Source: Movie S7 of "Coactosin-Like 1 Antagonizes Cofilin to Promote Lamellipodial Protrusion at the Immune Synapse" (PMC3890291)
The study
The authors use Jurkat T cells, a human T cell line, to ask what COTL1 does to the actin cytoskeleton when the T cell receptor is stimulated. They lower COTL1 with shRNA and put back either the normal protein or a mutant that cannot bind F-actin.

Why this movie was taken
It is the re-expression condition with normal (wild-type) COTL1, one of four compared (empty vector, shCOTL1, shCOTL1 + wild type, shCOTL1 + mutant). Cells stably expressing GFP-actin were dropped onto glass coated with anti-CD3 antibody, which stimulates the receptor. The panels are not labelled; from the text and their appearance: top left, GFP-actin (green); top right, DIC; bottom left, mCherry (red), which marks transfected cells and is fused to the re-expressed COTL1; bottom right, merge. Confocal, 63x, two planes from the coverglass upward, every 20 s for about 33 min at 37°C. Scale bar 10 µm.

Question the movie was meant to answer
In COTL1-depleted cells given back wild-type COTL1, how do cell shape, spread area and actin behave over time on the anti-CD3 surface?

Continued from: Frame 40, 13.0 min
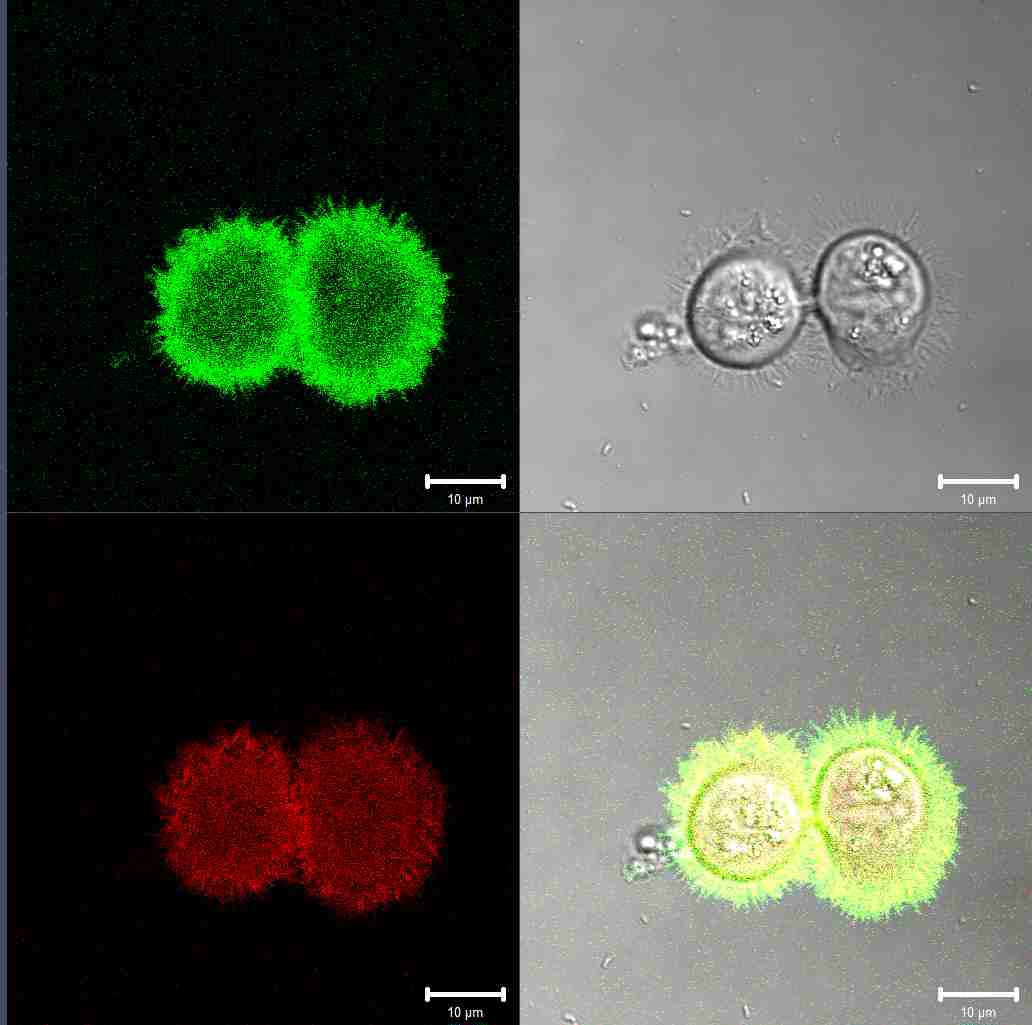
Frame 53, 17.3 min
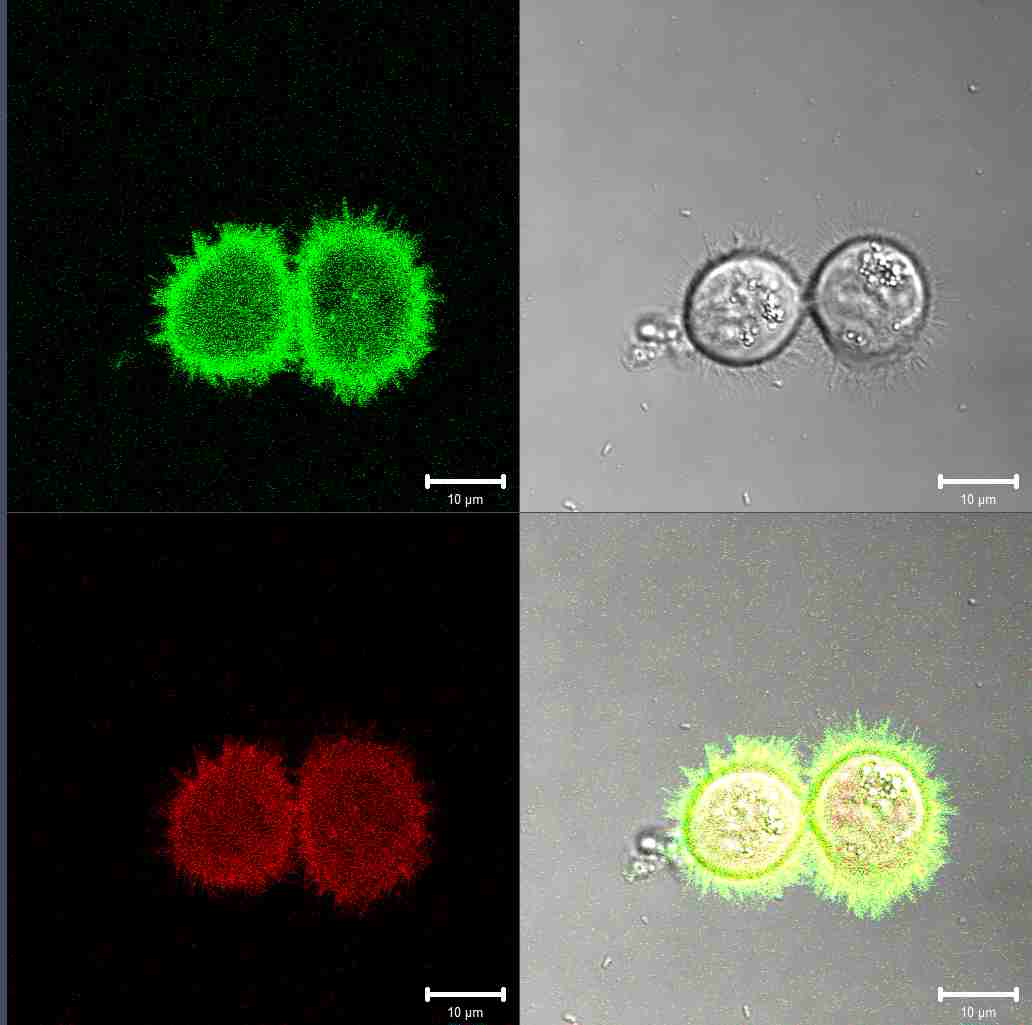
Both cells are now contracting slowly, so inward flow, disassembly and probably myosin II tension exceed edge assembly. The larger cell's COTL1-filled sheet withdraws by about 1.6 µm on its free flank over 4.3 min, roughly 0.006 µm/s, far slower than the initial spreading, while the spiky GFP-actin outline there moves in by only about 1 µm. The smaller footprint shortens by about 2 µm. Together the COTL1-filled sheets lose nearly a fifth of their area, so the plateau has given way to gradual retraction. Protrusion is not switched off, however: the smaller cell pushes out one more lobe beside its partner until 15.0 min, then loses it within about a minute, leaving spikes.

The sheet withdraws unevenly: GFP-actin spikes become coarser and more separate as gaps between them deepen, and COTL1 retreats farther than the spike tips. This supports retraction fibres, though some spikes could still be actively growing bundles. The actin ring persists and its inner border sharpens, so contraction does not mean collapse of the network.

The cells' shared contact shortens from both ends, from about 17 to 13 µm, as notches open between the two rims. In the middle, actin and COTL1 still join without a lasting gap, so the overlapping sheets are peeling apart from their edges. The bodies remain round and linked by a very short bridge.

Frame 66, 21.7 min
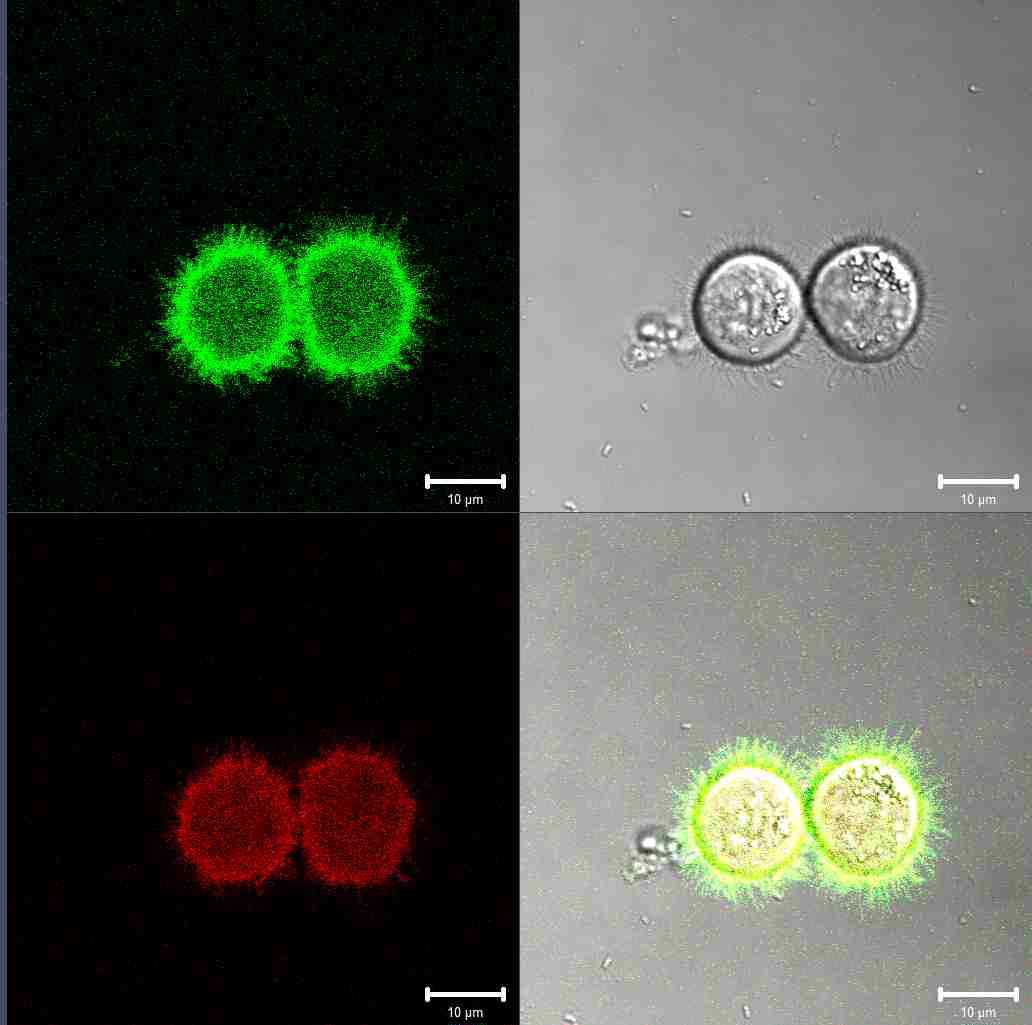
Both cells are now drawing their thin sheets back almost to the width of their bodies, so inward flow, disassembly and probably myosin II tension keep exceeding edge assembly. The larger footprint shortens from about 24 to 21 µm, and the smaller one narrows by about 1.5 µm. Retraction is uneven: the larger cell keeps a pointed end until 19.3 min, then loses roughly 2 µm there within a minute.

The COTL1 fusion's main margin withdraws to within about 1 µm of the body outlines, while a fine fringe of GFP-actin spikes remains outside it. Spikes left as the sheet recedes favour retraction fibres, though thin bundles may hold too little fusion to detect, and some could still be growing. The actin rings persist and become rounder, so assembly probably continues within smaller footprints.

The COTL1-filled contact between the cells shortens from about 12 to 8 µm as the notches at its ends deepen, with actin spikes crossing them, but its middle stays filled. The bodies become slightly narrower and sharper, consistent with cortical rounding. So here wild-type COTL1 accompanies a lasting ring, but not permanent spreading.

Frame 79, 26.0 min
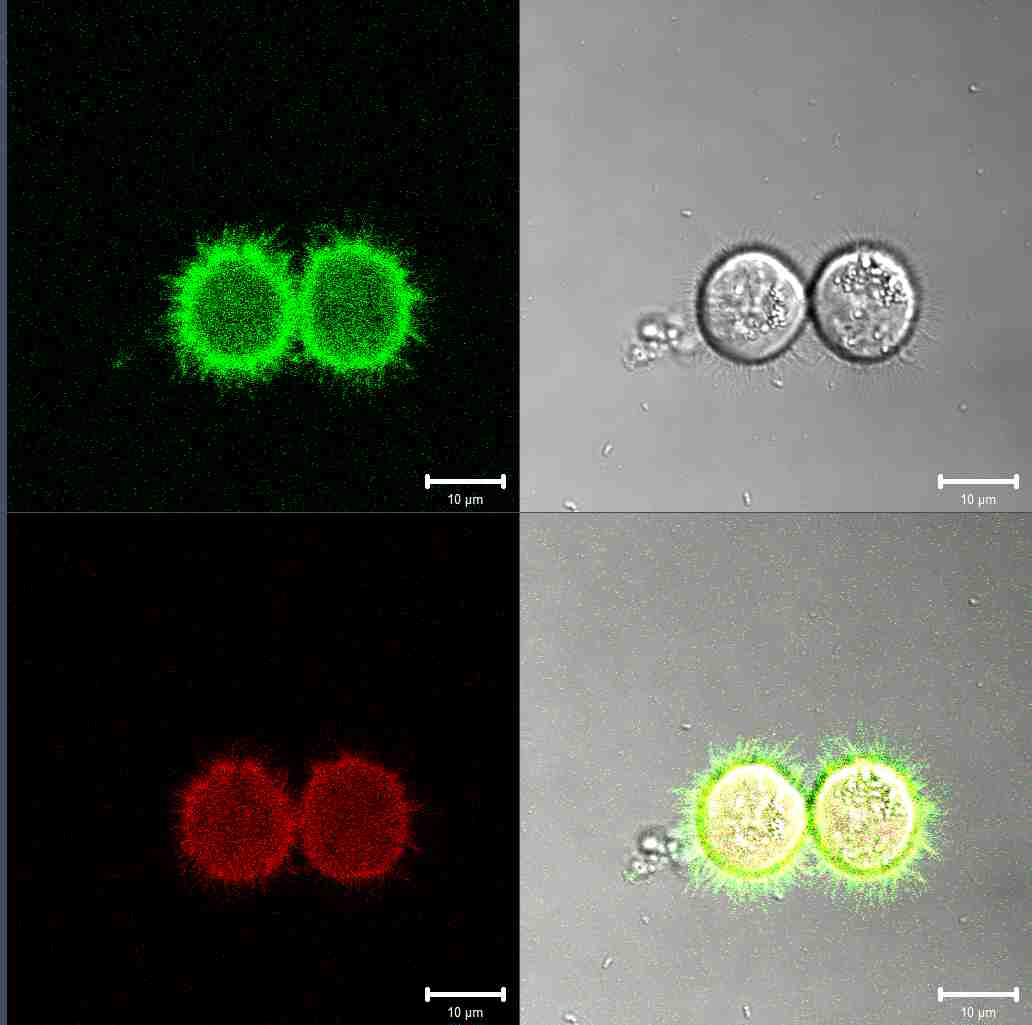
Retraction is slowing as both cells near a compact, rounded state: the COTL1-filled area falls by about 9%, half the loss of the previous interval, mostly by 23.3 min and with little change after that. Edge assembly therefore again almost offsets inward flow and disassembly. The smaller cell's actin ring narrows by only about 0.5 µm, while its neighbour's still narrows by about 1.5 µm, leaving little sheet beyond the body.

GFP-actin spikes still surround both cells, with faint fusion in some. Most stay outside the receding rim, as retraction fibres would, but one on the smaller cell's free edge stands out from about 23.3 min and is less distinct by 26.0 min. Some spikes may therefore still grow and shrink like filopodia.

The cells stay linked: COTL1 fusion and actin still bridge their contact along several micrometres, with little shortening, and the smaller body is drawn to a slight point there, suggesting that an adhesion or tether resists cortical rounding.

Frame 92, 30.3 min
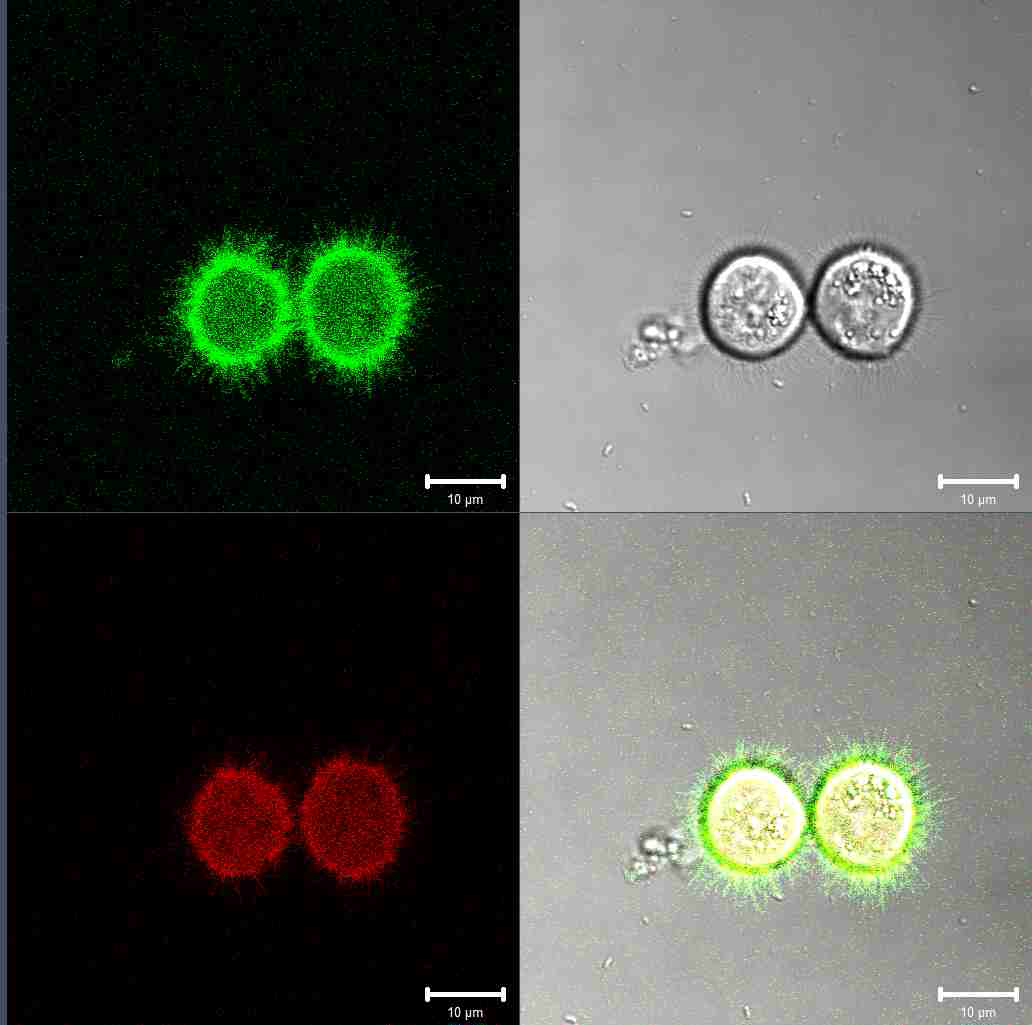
Both cells are still contracting, so inward flow and disassembly, probably helped by myosin II tension, outweigh edge assembly. The smaller cell now leads: its actin ring narrows gradually by about 2 µm, while its neighbour's shrinks by about 1 µm or less. The near balance I suggested at 26.0 min therefore did not hold in the smaller cell. Both rings stay continuous and become smoother, suggesting that actin is still being replaced as the contact contracts.

The smaller cell's rim draws in faster than its GFP-actin fringe, leaving finer, more exposed spikes, most about 3 µm long. This strengthens the case for retraction fibres. One spike on the larger cell's free edge stands out at 29.7 min but not at 30.3 min, so some may be dynamic, or bend out of the imaged planes. The COTL1 fusion fills both contracted cells and only faintly enters the fringe.

The band of COTL1 fusion bridging the cells shortens to about 4-5 µm and dims by about 40%, and actin narrows there, so their link is weakening, although the smaller body remains slightly pointed toward its partner.

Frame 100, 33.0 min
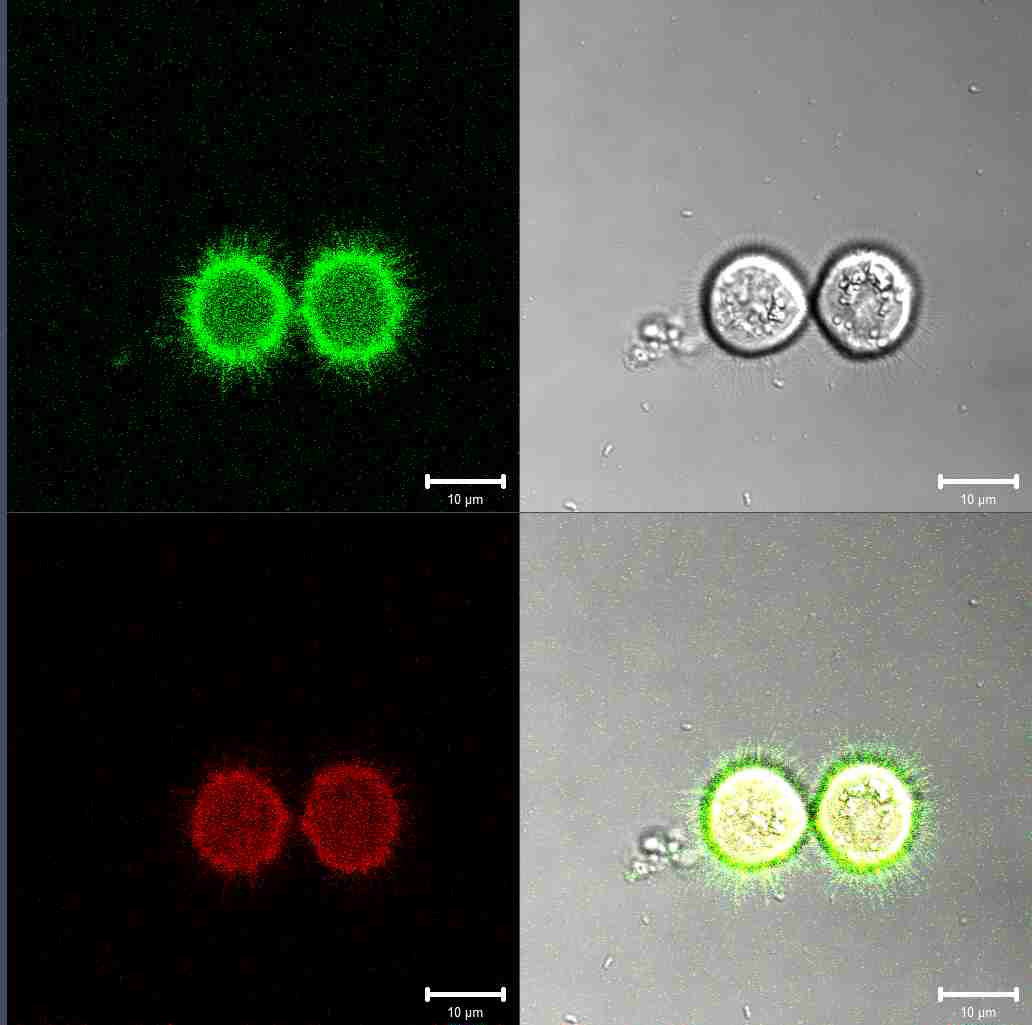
Both cells keep contracting to the end, so inward flow, disassembly and probably myosin II tension still exceed edge assembly. The larger cell now catches up: its COTL1-filled area narrows by slightly more than 1 µm, its partner's by about 1 µm, leaving them nearly equal in size. Both GFP-actin rings stay continuous, suggesting continued turnover within shrinking contacts, while the persistent fringe supports mainly retraction fibres.

The gap between the COTL1-filled areas widens, and the actin link narrows to a thin bridge. Both bodies now taper toward it, so although the link thins, it probably still bears tension against cortical rounding. Granules in the larger body shift inward, perhaps as it rounds, though a focus change could contribute.

Overall, these wild-type COTL1 cells spread within minutes, held their area for a while, then slowly retracted while keeping a peripheral actin ring. Whether COTL1 caused this requires the other conditions and more cells.

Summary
Anti-CD3 engages the T cell receptor, and in T cells generally this drives Arp2/3-branched actin assembly at the edge, opposed by retrograde flow, cofilin-driven disassembly and myosin II. COTL1 binds F-actin and may protect filaments from cofilin.

Both Jurkat cells carried the COTL1 fusion and were already pushing out ragged lobes at 0 min. By 1.7 min the larger cell's lobes had merged into a nearly complete circular lamellipodium, with an actin-rich rim around a sparser centre. It lengthened from about 17 to 29 µm by 4.3 min. The smaller cell extended and withdrew lobes on different sides, becoming more symmetric only after 6 min.

The combined GFP-actin footprint peaked near 850 µm² at 4-7 min and stayed within about 10% of that until 13 min, while lobes kept cycling until about 12 min and the edge turned from scalloped to spiky. From 13 to 33 min, both sheets drew back to about body width, leaving a GFP-actin fringe around continuous rings; the outline including the fringe fell to about 460 µm². Edge assembly probably slowed relative to inward flow and contraction, but did not stop.

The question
The movie answers this partly. It clearly describes two COTL1-re-expressing cells: they spread broadly within minutes (0.0 and 1.7 min), held a large, nearly round footprint with a peripheral actin ring (8.7 min), then retracted slowly (21.7 min) into compact cells with smaller rings and radial spikes (33.0 min). Wild-type COTL1 therefore accompanies strong spreading and a lasting ring, but not a permanently spread sheet.

The companion movies, one cell each, support rescue of spreading. The empty-vector cell spreads into a round sheet of about 600 µm² within 3 min, whereas the shCOTL1 cell blebs and the cell with the non-binding mutant extends a blunt projection, neither exceeding about 215 µm². The vector cell also retracts, falling below half its peak by about 15 min and ending as a small ring with radial spikes, so late retraction is not a failure of rescue.

These few cells cannot show how complete rescue was or how variable each condition is. The touching neighbours constrain each other, GFP-actin is saturated in places, and light damage could contribute to late retraction.

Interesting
1. The COTL1 fusion fills the sheet but only faintly enters the late actin fringe (21.7 and 33.0 min). The vector cell's mCherry, probably an unfused marker, is also nearly absent from its late fringe, so this is probably not special to COTL1: the spikes hold too little cytoplasm to detect. They are probably mainly retraction fibres, with moderate confidence. TIRF with a membrane dye would test this.

2. The actin ring stays continuous as the contact shrinks, as it also does in the vector cell. Assembly may keep replacing actin in the shrinking ring, or the late ring may be mostly rounded-body cortex near the glass. I am confident it persists, not why. GFP-actin photobleaching, Arp2/3 or myosin II inhibition, and finer optical sections would separate these.

3. The cells remain linked as they round: their COTL1-filled contact shortens from about 12 µm at 17.3 min to 2-3 µm at 33.0 min, when both bodies taper toward the bridge. An adhesion, membrane tether or leftover division bridge could carry tension. Tension is likely; identity is unknown. Laser cutting should produce recoil, while LFA-1 blocking, membrane dye and midbody markers could identify the link.

